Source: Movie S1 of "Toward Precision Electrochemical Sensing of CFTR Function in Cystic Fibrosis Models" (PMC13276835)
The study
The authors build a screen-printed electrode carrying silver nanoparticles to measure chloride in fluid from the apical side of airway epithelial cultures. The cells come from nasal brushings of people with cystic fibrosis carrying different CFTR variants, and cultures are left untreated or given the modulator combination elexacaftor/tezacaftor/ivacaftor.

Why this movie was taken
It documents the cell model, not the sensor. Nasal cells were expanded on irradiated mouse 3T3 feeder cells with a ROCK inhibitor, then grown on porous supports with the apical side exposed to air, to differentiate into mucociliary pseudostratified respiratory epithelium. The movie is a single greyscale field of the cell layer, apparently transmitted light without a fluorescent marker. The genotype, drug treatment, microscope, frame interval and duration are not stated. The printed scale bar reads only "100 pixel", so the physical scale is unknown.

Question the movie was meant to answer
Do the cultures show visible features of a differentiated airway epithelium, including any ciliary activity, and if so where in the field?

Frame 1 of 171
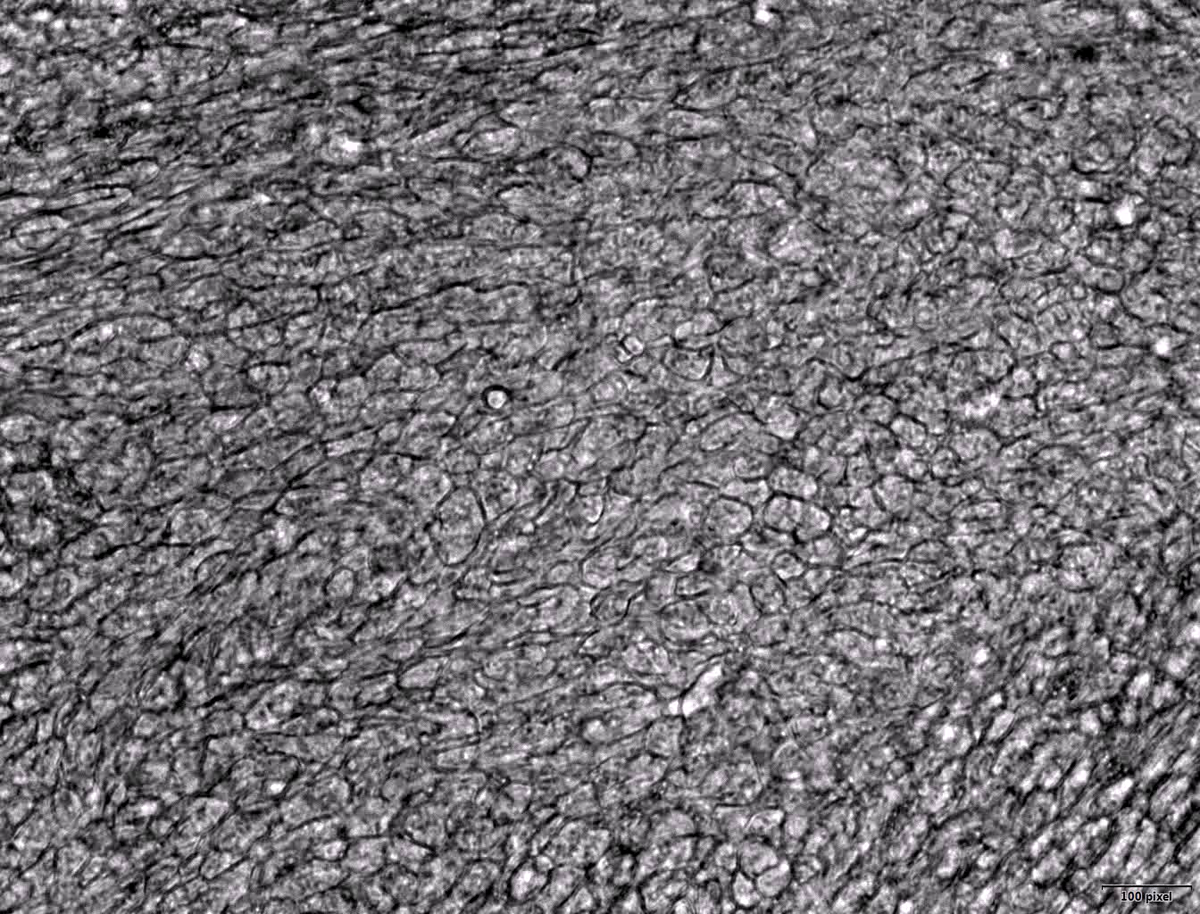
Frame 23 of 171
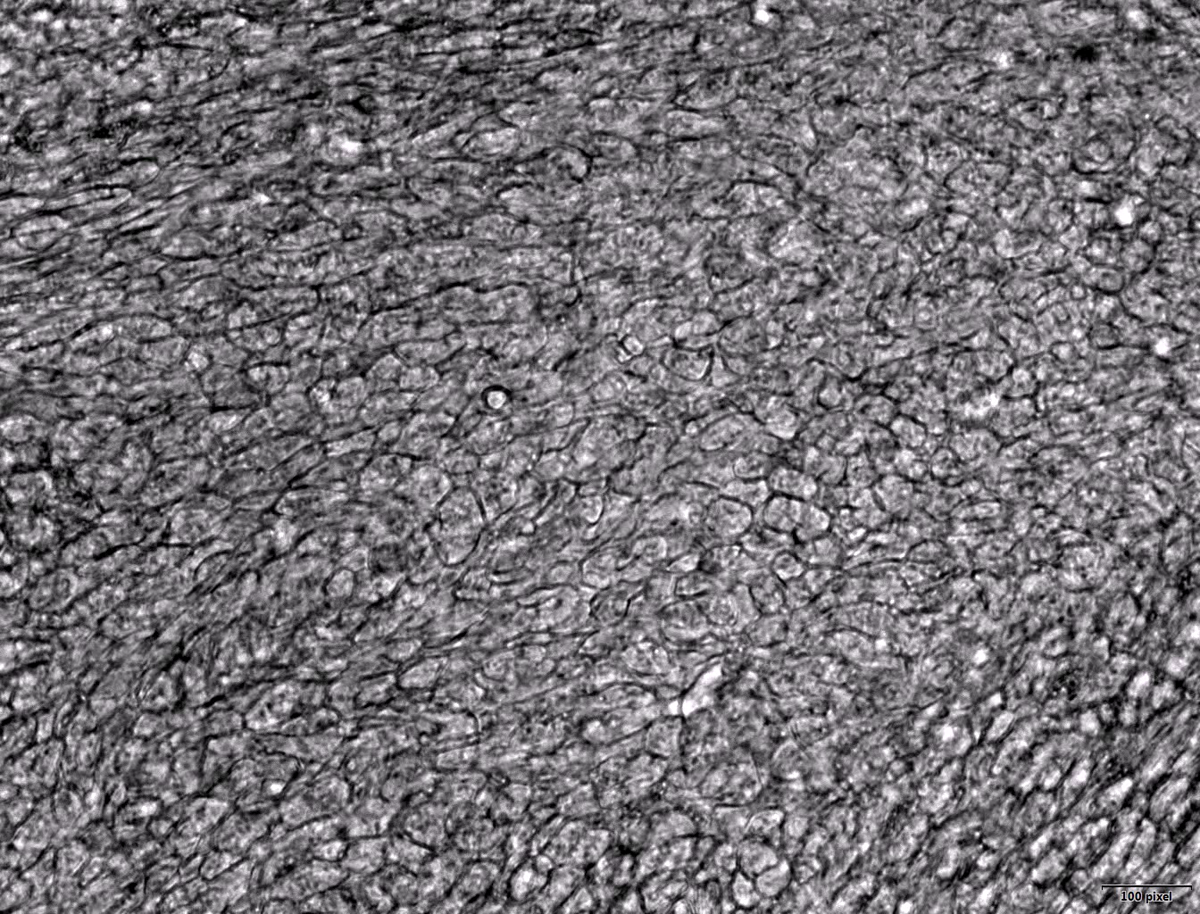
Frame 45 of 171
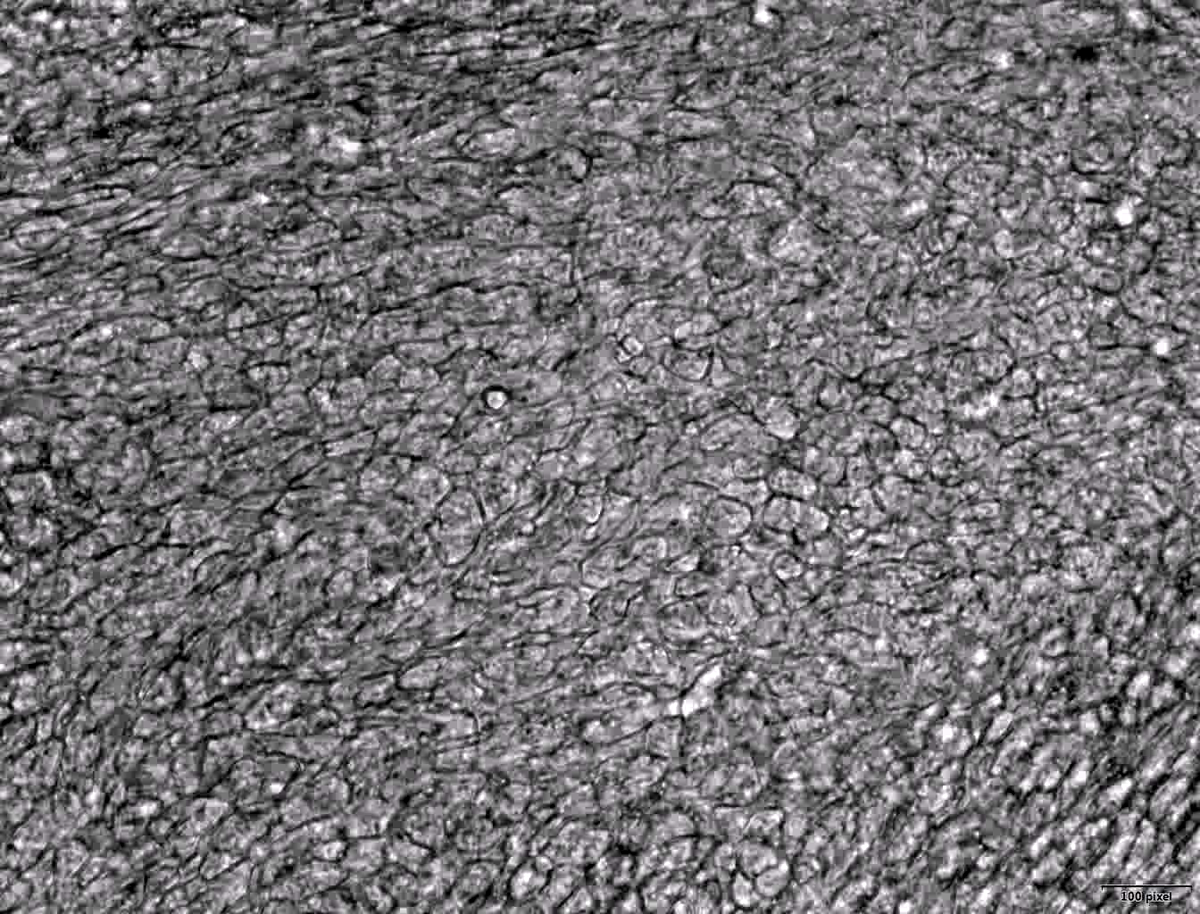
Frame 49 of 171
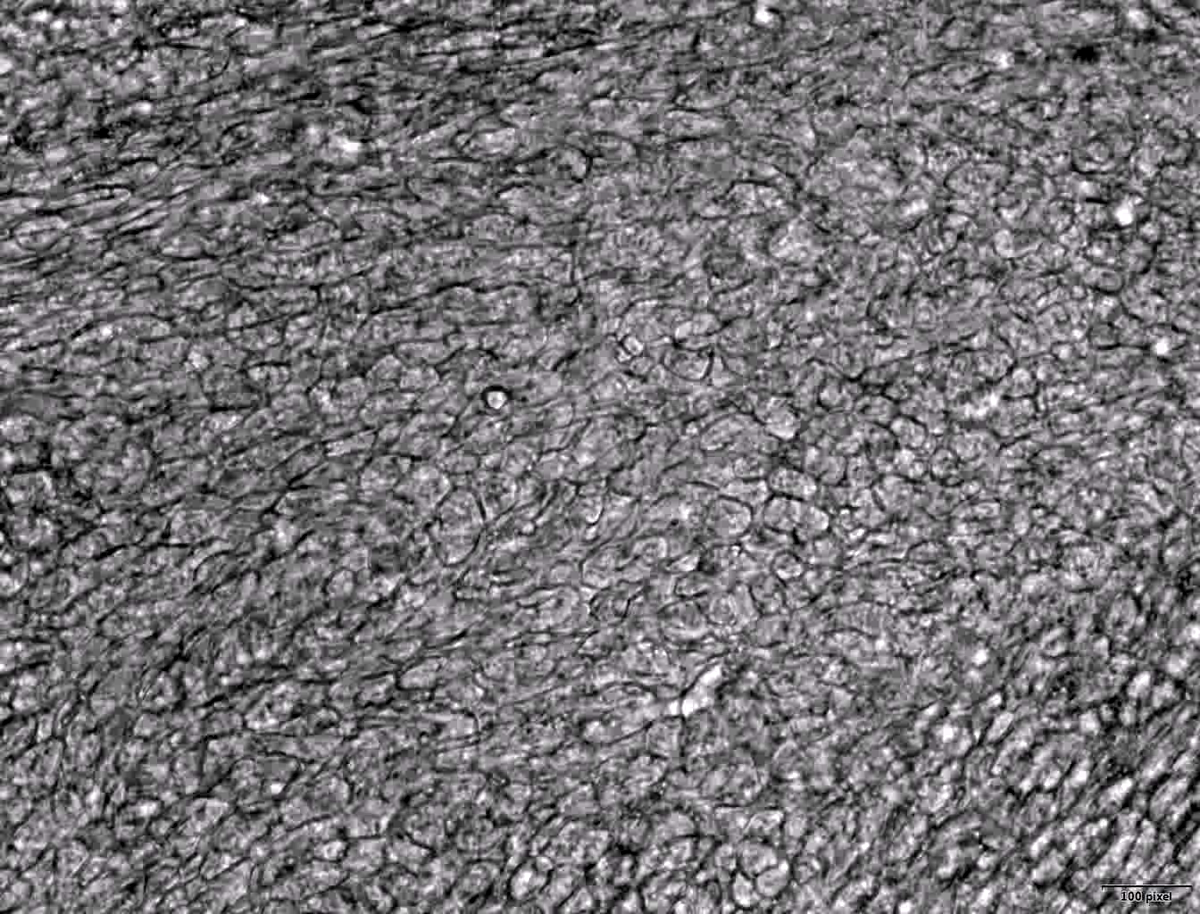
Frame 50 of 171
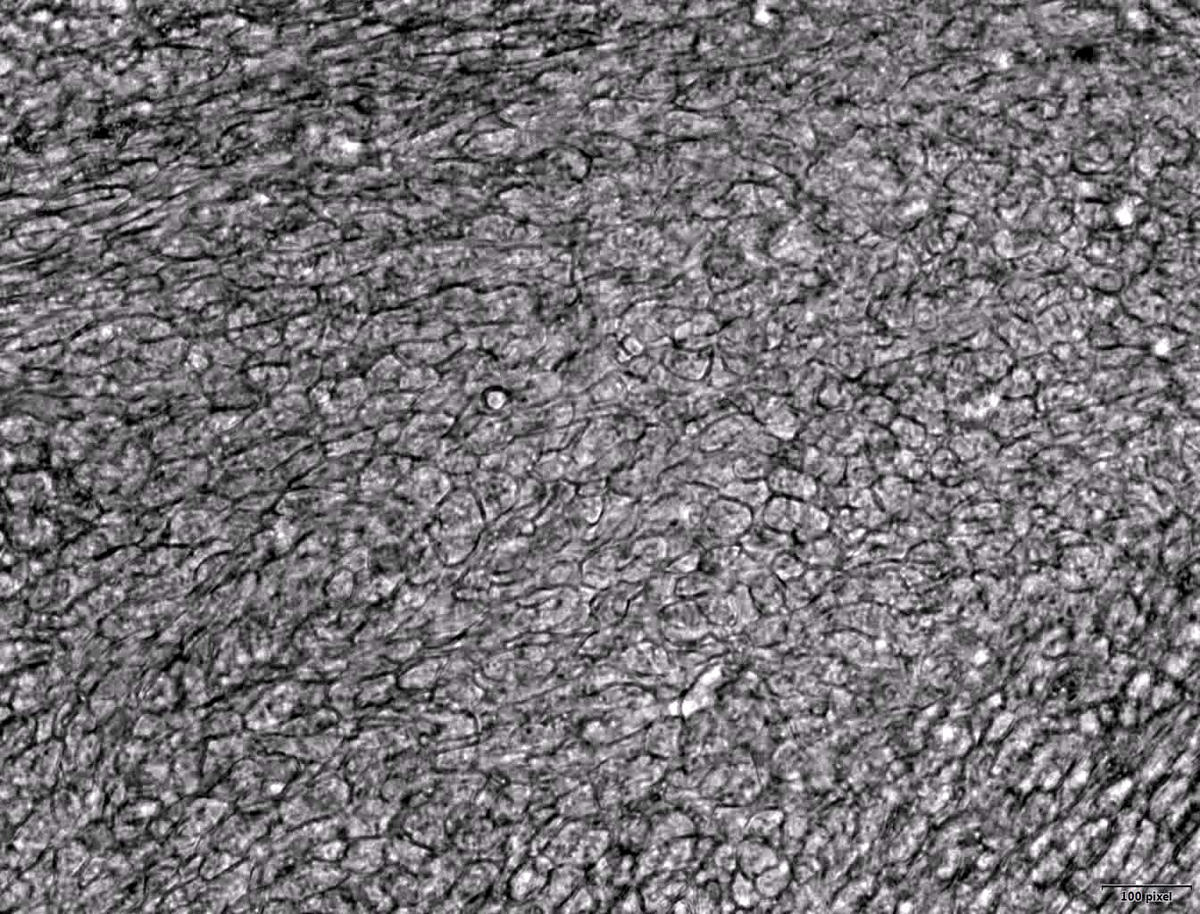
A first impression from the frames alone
Flicker patches are smaller than the cell outlines around them, so beating apical surfaces and visible borders may lie at different levels. The notes describe about 36 strong patches, mostly half a compact cell wide, flickering over fixed borders. A mature multiciliated cell usually carries cilia over most of its apical face, so its whole outline might be expected to flicker. The focal plane may instead show borders or nuclei of deeper cells while narrow ciliated apices flicker above them, as a pseudostratified layer would allow. Other readings are partial or young tufts, or only the strongest part of each tuft surviving compression. This also weakens my earlier statement that elongated cells themselves are ciliated: the flicker may belong to cells lying over the elongated outlines.

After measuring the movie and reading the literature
Cilia beat in spots unlike visible cell outlines
In one film of a cultured airway layer, the edges of 75 of 88 beating spots did not stand out as matching the visible cell outlines, but a single focus cannot tell whether the spots lie at another level, overhang their cells or are small tufts within them.

Whether the beating and the visible borders lie at different levels cannot be decided from this file: it has one field and one focus, with no stain and no second movie. What can be tested is whether the beating spots have the shape of the visible cells, and mostly they do not.

The beating is real and spotty. After removing a slow rigid drift, keyframes alone and changes within each compression cycle show the same scattered sites (r=0.78). There are 88 at one cut-off and 48 to 179 at others, so the first reader's 36 is not a count. Sites occur over compact and streamed areas.

A typical spot is 22 px wide at half its peak, against about 30-50 px by eye for clear compact cells. This size gap is fragile: spot width runs from 12 to 25 px with settings, cell size could not be measured automatically, and some spots appear to fill an outline at a low cut-off. Compression does not shrink uniform synthetic beating.

The edge test is stronger. Only 13 of 88 spots have an edge that stands out as lying on dark lines, where up to about 9 are expected by chance. Synthetic beating that fills image cells scores 84 of 88, and 84 of 85 for larger cells. These controls are upper bounds, because their cells were drawn from the same lines. The real match is nevertheless above chance on average and repeats between halves of the movie, so a minority of beating cells probably do share visible borders.

The same test cuts against a firm reading. Beating displaced from its own cell, as sweeping or defocused cilia could give, scores 9 of 88 with the real spot size, and small tufts inside larger cells score 18 of 88. Nor do strong lines cross the spots more than chance (13.6% v 16.0%). Narrow ciliated tops over other cells remain the leading account, because such cultures stratify with cilia on surface cells and the same group shows apical markers above deeper nuclei, but I put it at only 0.4. With an assumed camera, spots would be about 8 um, an ordinary apical width.

The paper reports only that cilia beat; Figure S1 shows still frames. The nearest work, PMC10394421, already maps beating patches and warns that pseudostratified layers do not share one focal plane. What is left is a count for one field: a useful caution against naming ciliated cells by their visible outline, of low general interest.

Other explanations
1. Same level, but beating cilia overhang or are defocused, so flicker is displaced and blurred relative to its cell: about 0.3. For: simulated displacement of 7 px with blur on small cells gives 9/88 hits and a 21.9 px spot, close to the real 13/88 and 21.6 px. Against: no common sideways shift of all sites gives better near-edge alignment, though random directions would not be caught.
2. Partial or young tufts inside larger visible cells: about 0.2. For: 20 px tufts inside larger cells give 18/88 hits; sites lie slightly farther from the strongest lines than random points (32 v 27 px, p=0.013 at one of three cut-offs). Against: only border-anchored half-cell tufts are disfavoured (ring 3.3 v real 2.4).
3. Only the core of each tuft survives compression: about 0.05. Uniform beating is not shrunk; beating tapering to the border shrinks a 29 px cell to 18 px but keeps a strong border ring. The original encoder is unknown.
4. Whole-cell, in-register beating of the visible cells at most sites: about 0.05; it may hold for a minority.
5. Noise, drift or block artefact for the site map: rejected.

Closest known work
Nearest: PMC10394421 (opened): video maps of beating patches in air-liquid cultures, down to a single patch, stating that pseudostratified layering makes it hard to keep all ciliated cells in one focal plane and that focusing strongly affects the method. Same kind of map and same caution. Left as new: only a count of how seldom beating spots match visible outlines in one compressed field.
PMC5740081 (opened): conditionally reprogrammed cultures, including CF, stratify with cilia on surface cells; fixed tissue, no flicker.
PMC10483775 (opened): same group; nuclei at bottom, differentiation antigens at apical side; fixed tissue.
PMC12193728 (opened): active area called probably highly software-dependent, as threshold matters here.
PMC9507127 (opened): apical area of mouse tracheal multiciliated cells grows as centrioles amplify; bears on the young-tuft rival.
PMC13703304 (opened): reprogrammed nasal cultures, active area and beat frequency; no outline match seen.
PMC7468155 (opened): human tracheal ciliary beat; no outline comparison seen.

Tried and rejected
Raw temporal SD followed drifting edges. Watershed cell size follows the seed scale. Spots crossed by strong lines: 13.6% v 16.0% by chance, against the idea of flicker lying across fixed borders more than chance. Ray distance to borders: no difference at two of three cut-offs. Common sideways offset: none at the near edge. My earlier argument that overhang would enlarge spots failed: the overhang simulation gave spots of the real size, so its probability was raised and the two-level reading lowered from 0.6 to 0.4. First codec simulation had too little noise; in the repeat, within-cycle background was above the real value (6.9 v 4.5). Beat frequency was not measured: frame interval unknown, frames repeat. My first um conversion was inverted and is corrected. All simulated cells were outlined from the same dark lines.

